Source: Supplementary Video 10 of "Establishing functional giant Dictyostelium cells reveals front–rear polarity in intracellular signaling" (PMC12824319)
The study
The authors enlarge Dictyostelium discoideum cells by partly blocking cytokinesis (10 µM blebbistatin plus shaking culture), giving multinucleated giant cells in which signals inside one cell can be imaged.

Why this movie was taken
Wild-type AX2 cells expressing Flamindo2-RFP, starved about 8 h in buffer, were given 10 µM cAMP locally from a glass needle. The black asterisk appears to be the added marker for the needle tip. Flamindo2 dims when cAMP rises; RFP does not respond to it. Colour shows the RFP/Flamindo2 ratio pixel by pixel, so a higher ratio means more cAMP; the frames carry no colour key, so which colours are high is unsure. Background is white. Single panel, whole field with cells of different sizes, spinning-disk confocal, 40× objective, 5 s intervals, printed clock 0 to 900 s. Scale bar probably 50 µm (from Fig. 4d).

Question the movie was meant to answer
When cAMP is supplied from one spot, how do the cells' cAMP signal, shape and position change over time, and where?

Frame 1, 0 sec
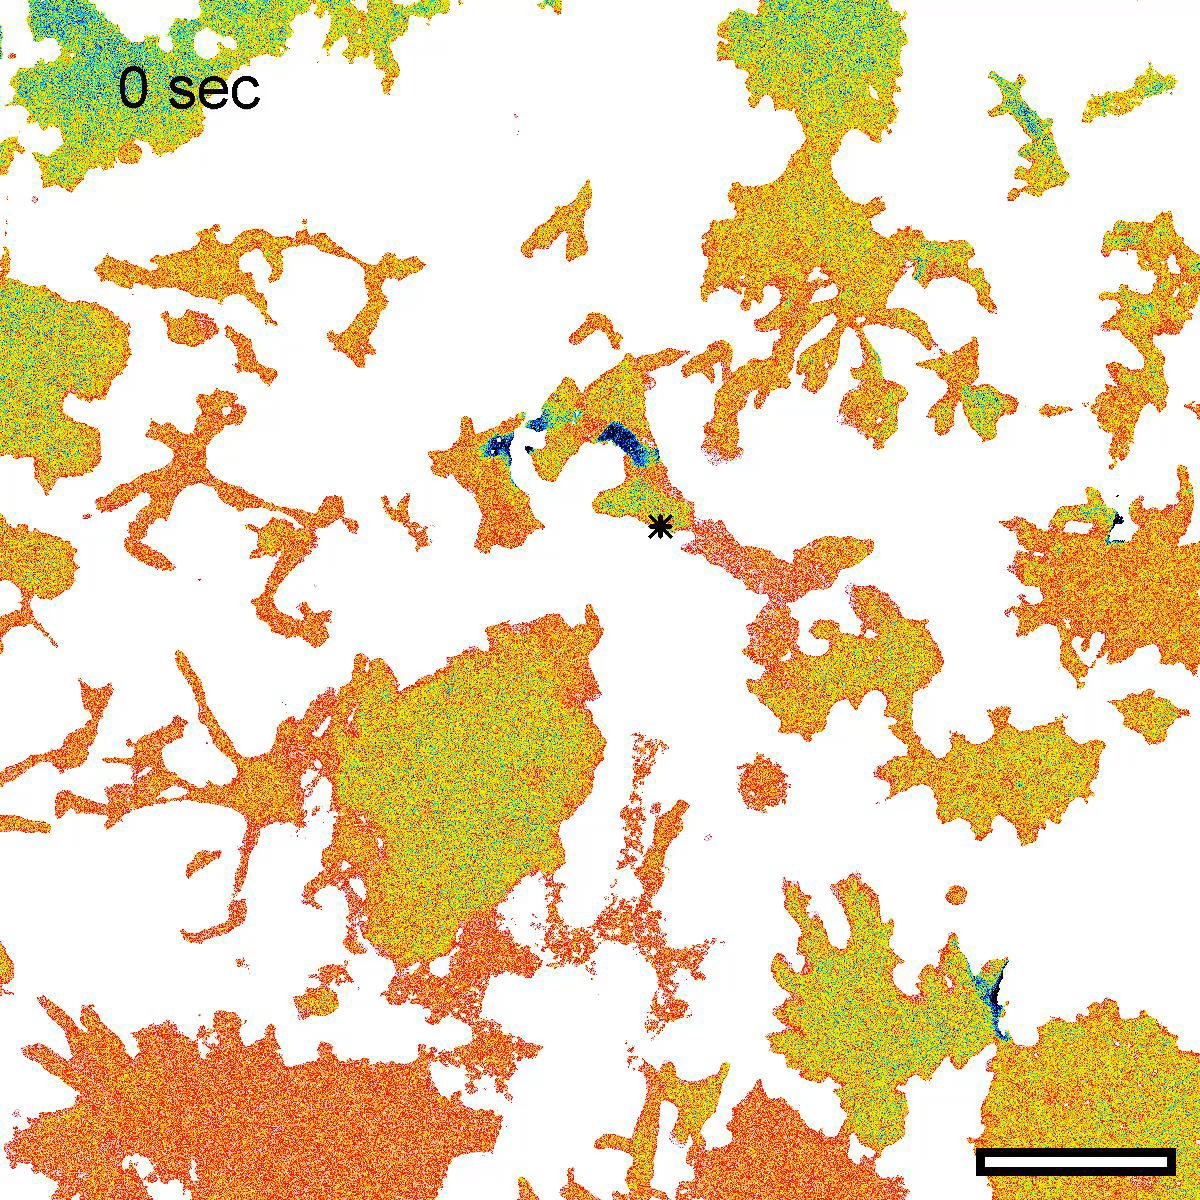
These are starved Dictyostelium cells, many of them giant, multinucleated cells in which partial block of cytokinesis has left many nuclei sharing one cytoplasm. The largest whole cell, below the needle, spans roughly 70 by 90 µm if the bar is 50 µm, against 10 to 20 µm for an ordinary amoeba. After about 8 h of starvation, wild-type cells are known to carry the cAMP receptor cAR1. Binding activates adenylyl cyclase, so the cell makes and secretes more cAMP and relays the signal, until adaptation and phosphodiesterases end the pulse. The same receptors bias actin-driven protrusion toward the source. The needle therefore asks whether one point of cAMP evokes a local or cell-wide response, whether it spreads, and whether cells turn toward it.

At time zero, neighbouring cells already differ in RFP/Flamindo2 ratio, probably because cAMP level or sensor expression varies. Most are fairly uniform inside, with shifted values at thin edges and arms, where weak signal makes the ratio less reliable. Small extreme patches near the needle and at a distant contact may be overlap or debris rather than cAMP. Spread lobes and branched arms point in many directions, so no shared polarity toward the needle is evident yet.

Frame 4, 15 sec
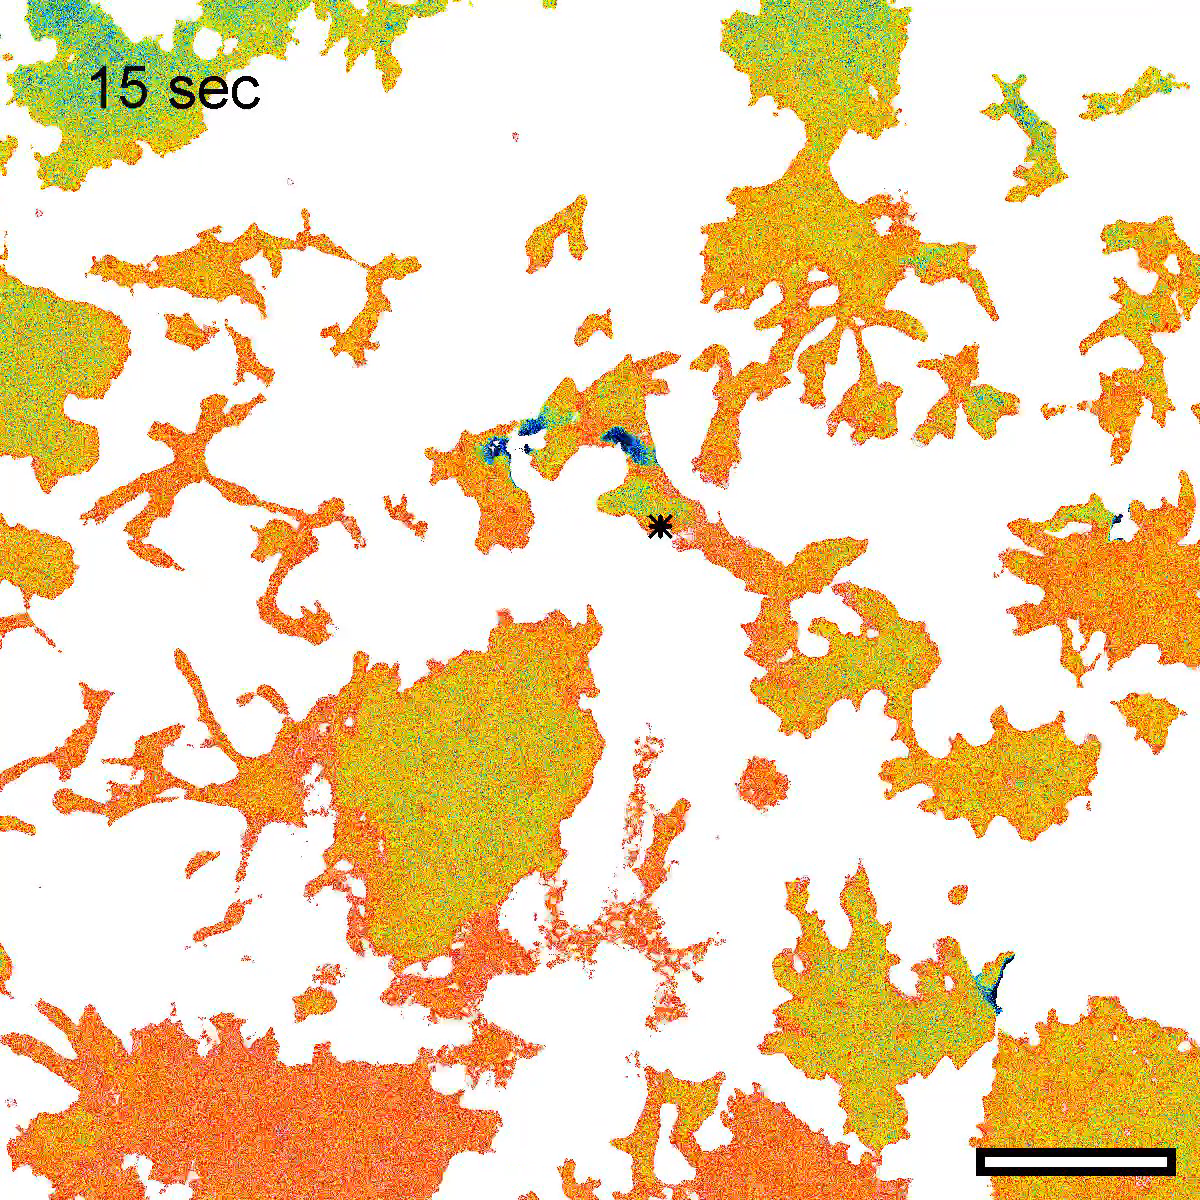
The cell whose end lies at the needle tip is relaxing from a state it already had at time zero. Its stalk and the lobe at the stalk's far end start at a markedly shifted RFP/Flamindo2 ratio and move toward their neighbours' values, mostly within these first 15 s. In another movie of this study the same side of the scale is reached in brief pulses that sweep across cells, so this is probably the falling phase of a cAMP pulse that began before recording, with adaptation and phosphodiesterases ending it, rather than a response switched on now. Thin, dim cytoplasm entering the focal plane could add to it. The giant cell below the needle shows no front sweeping across it, only a slight overall drift close to the flicker between frames, so relay is not yet evident.

Actin-driven remodelling continues: the lobed cell above the needle lengthens an arm roughly toward it, while thin arms elsewhere withdraw or leave the focal plane. Cell bodies stay put and protrusions show no common direction, so chemotaxis is not yet established.

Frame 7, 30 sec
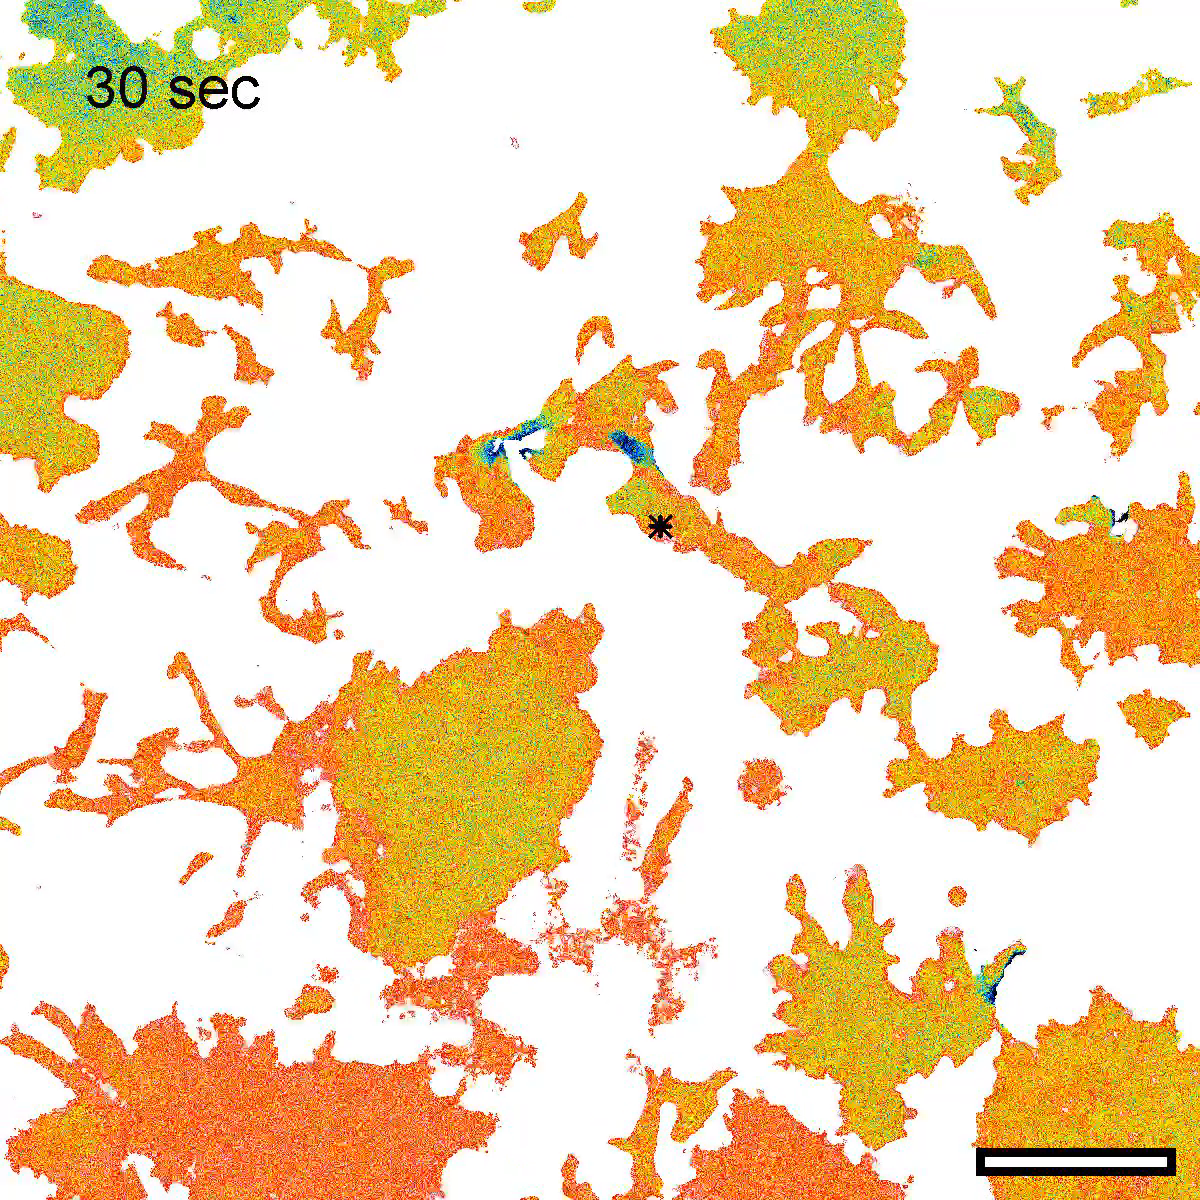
The cell ending at the needle tip continues its ratio shift, but more slowly: its body moves a little further toward its neighbours' values, while the thin edge beside the tip fills in and becomes continuous with the adjacent lobe. Spreading cytoplasm or a change in focus could therefore explain part of the shift, which weakens the case for a pure cAMP response. The giant cell below drifts only slightly as a whole, still close to flicker, with no front starting on its needle-facing side. No cell-wide relay pulse is visible by 30 s. cAR1-driven adenylyl cyclase activation usually takes a minute or more to peak, so this early quiet does not rule one out.

Actin remodelling remains faster and local. The slender cell beside the giant cell extends its tip roughly needleward, and a small cell above the needle bends into an arch, while thin strands elsewhere narrow or break from view. Large cell bodies stay put, so there is still no shared chemotactic direction.

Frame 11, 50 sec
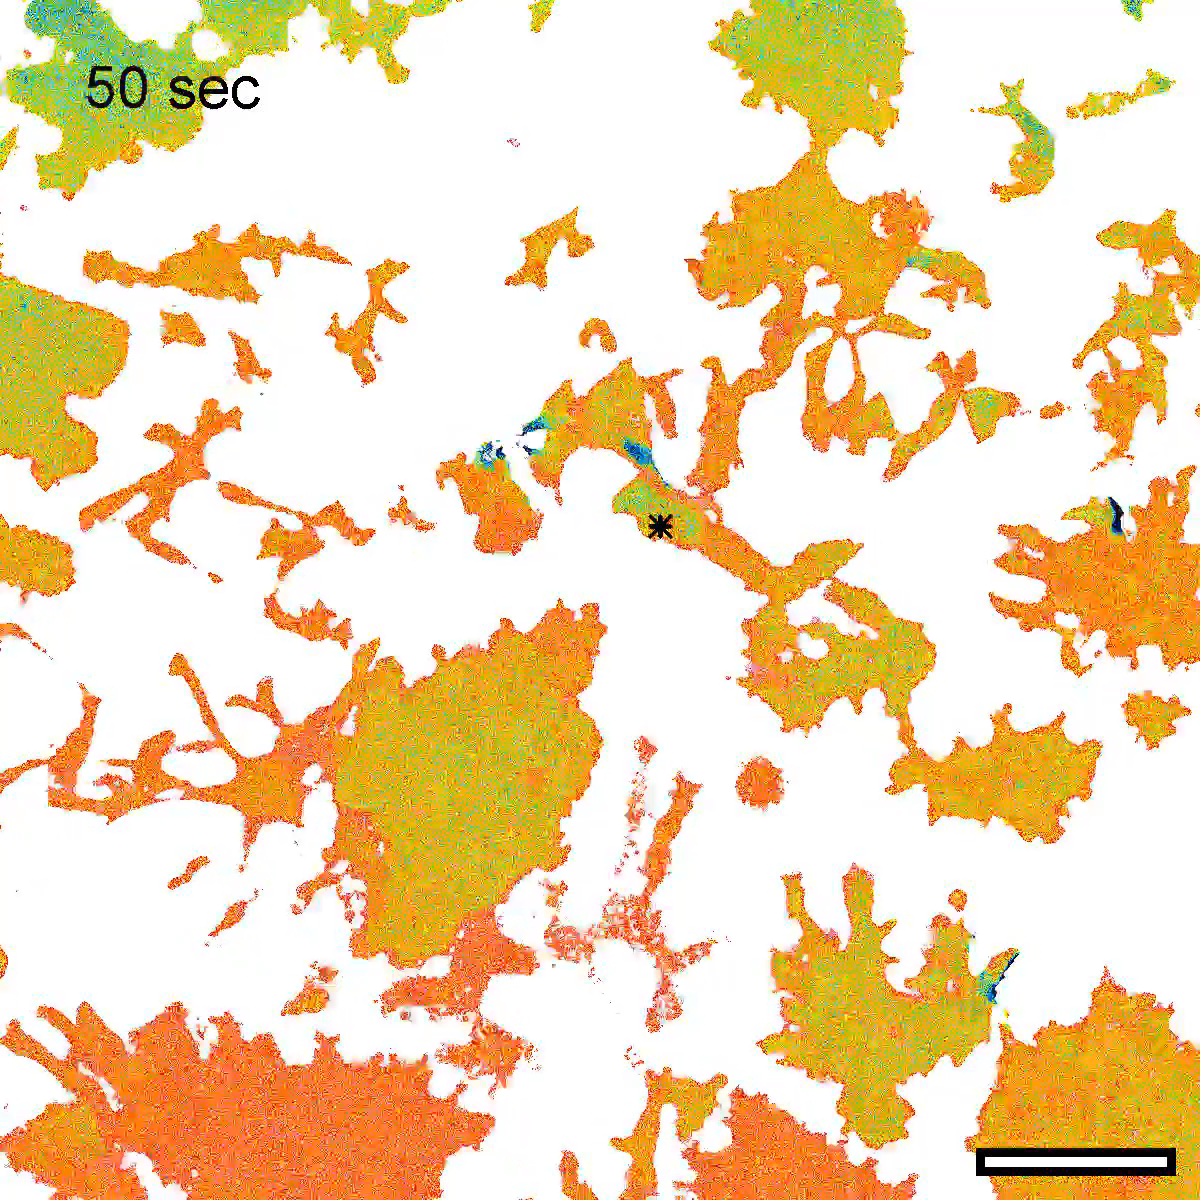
The cell at the needle tip now develops a difference within itself. The shifted RFP/Flamindo2 ratio, confined to its end lobe at 30 s, expands step by step over 20 s to cytoplasm on both sides of the tip, while the stalk leading away barely changes. The patch shifts the opposite way from the pulses seen in another movie of this study, so it probably does not mark cAMP synthesis driven by cAR1 close to the source. A local fall held this sharply is also hard to explain, because cAMP diffuses quickly through cytosol. Local thickening, overlap with a neighbour or contact with the needle is likelier. The giant cell below shows no front and neighbours no synchronous shift, so relay remains unseen.

Actin remodelling brings one neighbour closer: its arm above the needle sends a thin, dim extension down to the edge of the needle cell. This is the nearest approach to the source so far, but one arm is not chemotaxis. Meanwhile the thin bridge between the lobed cell and the cell beside it breaks, or leaves focus, and large bodies stay in place.

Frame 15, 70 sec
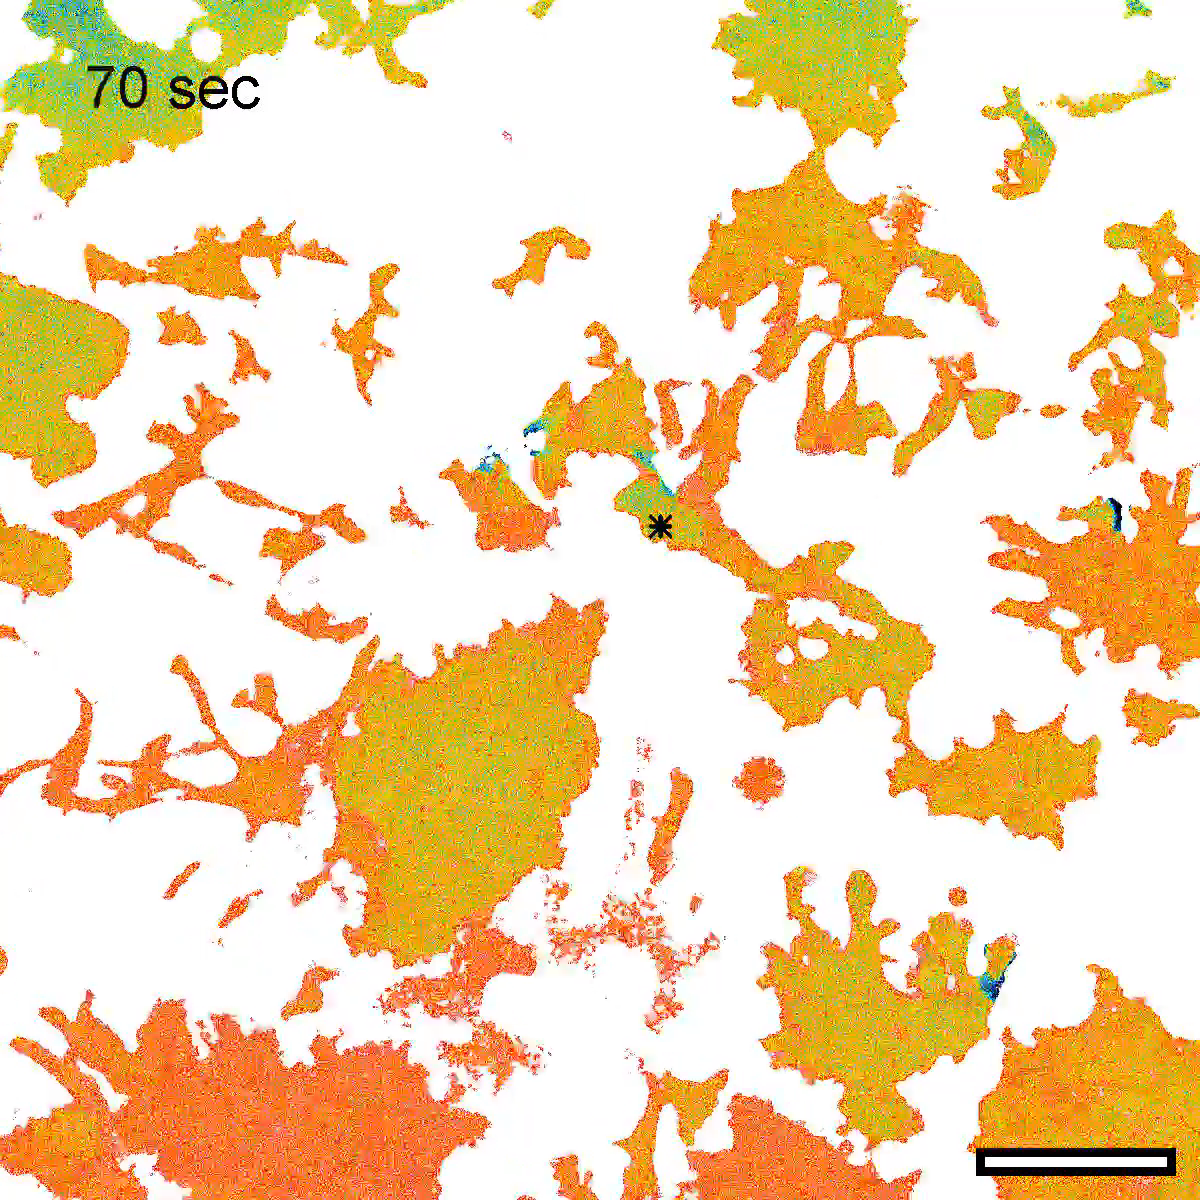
Actin-driven protrusion near the source is now stronger than any cAMP change. The dim extension that reached the needle cell by 50 s fills with cytoplasm and thickens into a broad foot pressed against it beside the tip. By 70 s the link from this arm back to the lobed cell has narrowed or broken, so it may be a separate amoeba moving in. The small arched cell stretches down to the cell below it, and the cell on the other side of the needle spreads a thin lobe roughly needleward. Early chemotaxis through cAR1 could explain this cluster, but contact or random protrusion remain possible, and large bodies stay put.

The needle cell's shifted RFP/Flamindo2 ratio persists around the tip without spreading along its stalk. The extreme patch at its upper junction shrinks and moderates while the junction changes shape, so overlap or thin cytoplasm probably contributes there. The giant cell shows no front, and no relay is visible by 70 s.

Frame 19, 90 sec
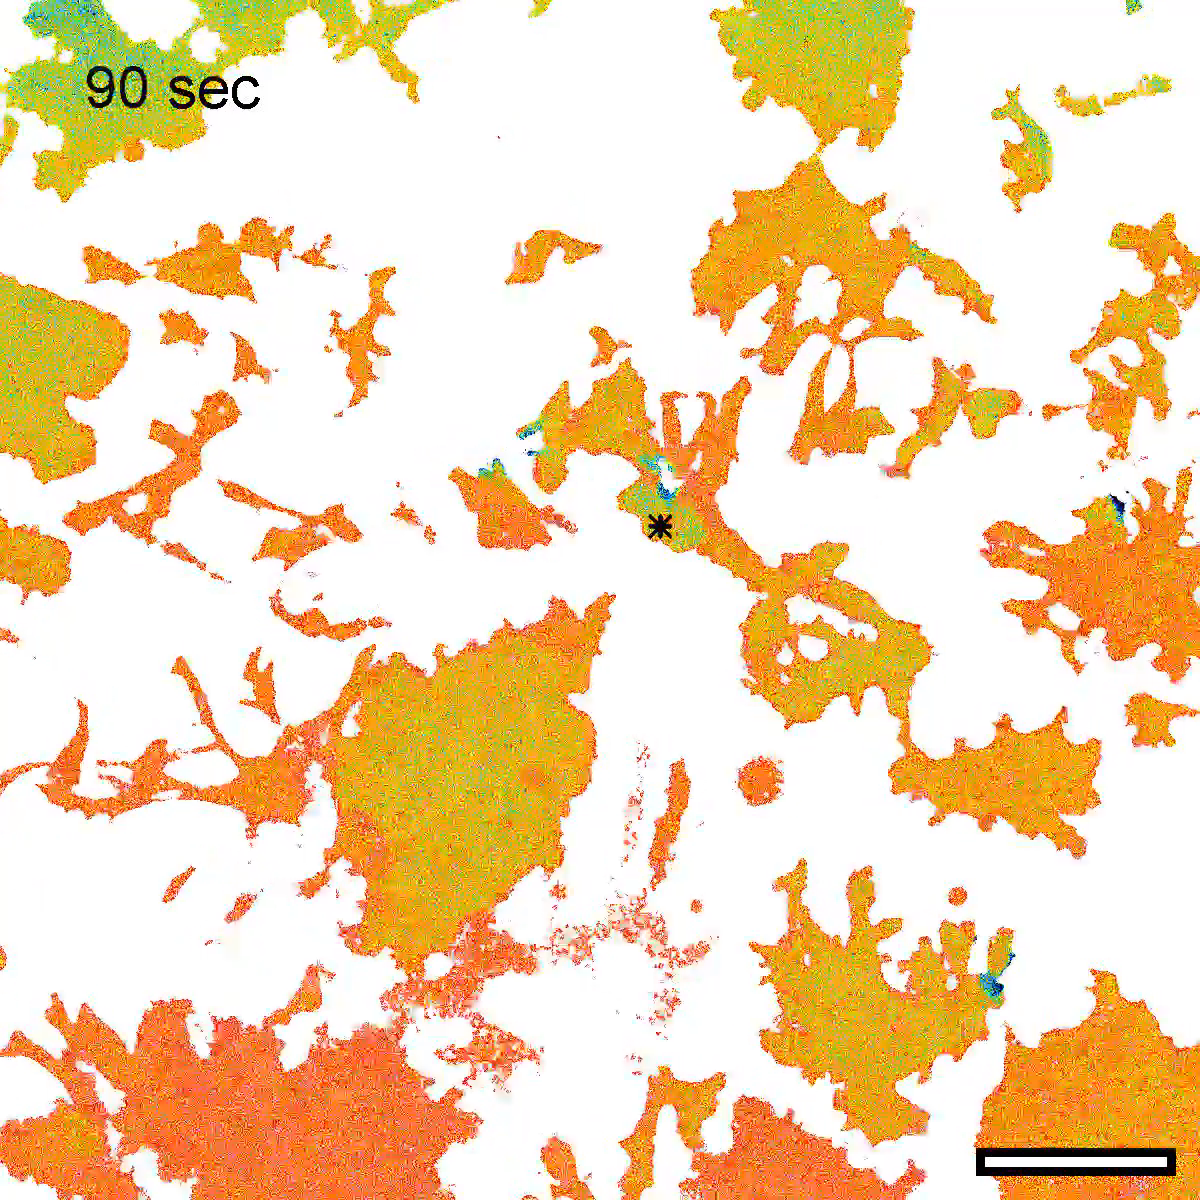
The cell at the needle keeps its local difference instead of turning it into a cell-wide cAMP pulse. The shifted RFP/Flamindo2 ratio stays around the tip and its stalk remains unchanged. With cAMP diffusing fast, a patch held this sharply for about 40 s, and on the side away from a pulse, increasingly suggests overlap, contact or a separate small cell. From about 80 s a gap opens between the needle cell's upper junction and the arm that pressed against it, and the most extreme ratios return along the thin margin of that gap, where the ratio is least reliable.

The giant cell shows no directional front, only a faint overall drift near flicker, so relay is still unseen at 90 s.

The cell on the other side of the needle pushes its dim lobe further needleward while its rear edge withdraws a few micrometres, consistent with cAR1-guided movement. The arched cell, however, loses its visible link to the cell below, and another small cell extends sideways, so a shared chemotactic response is unproven.

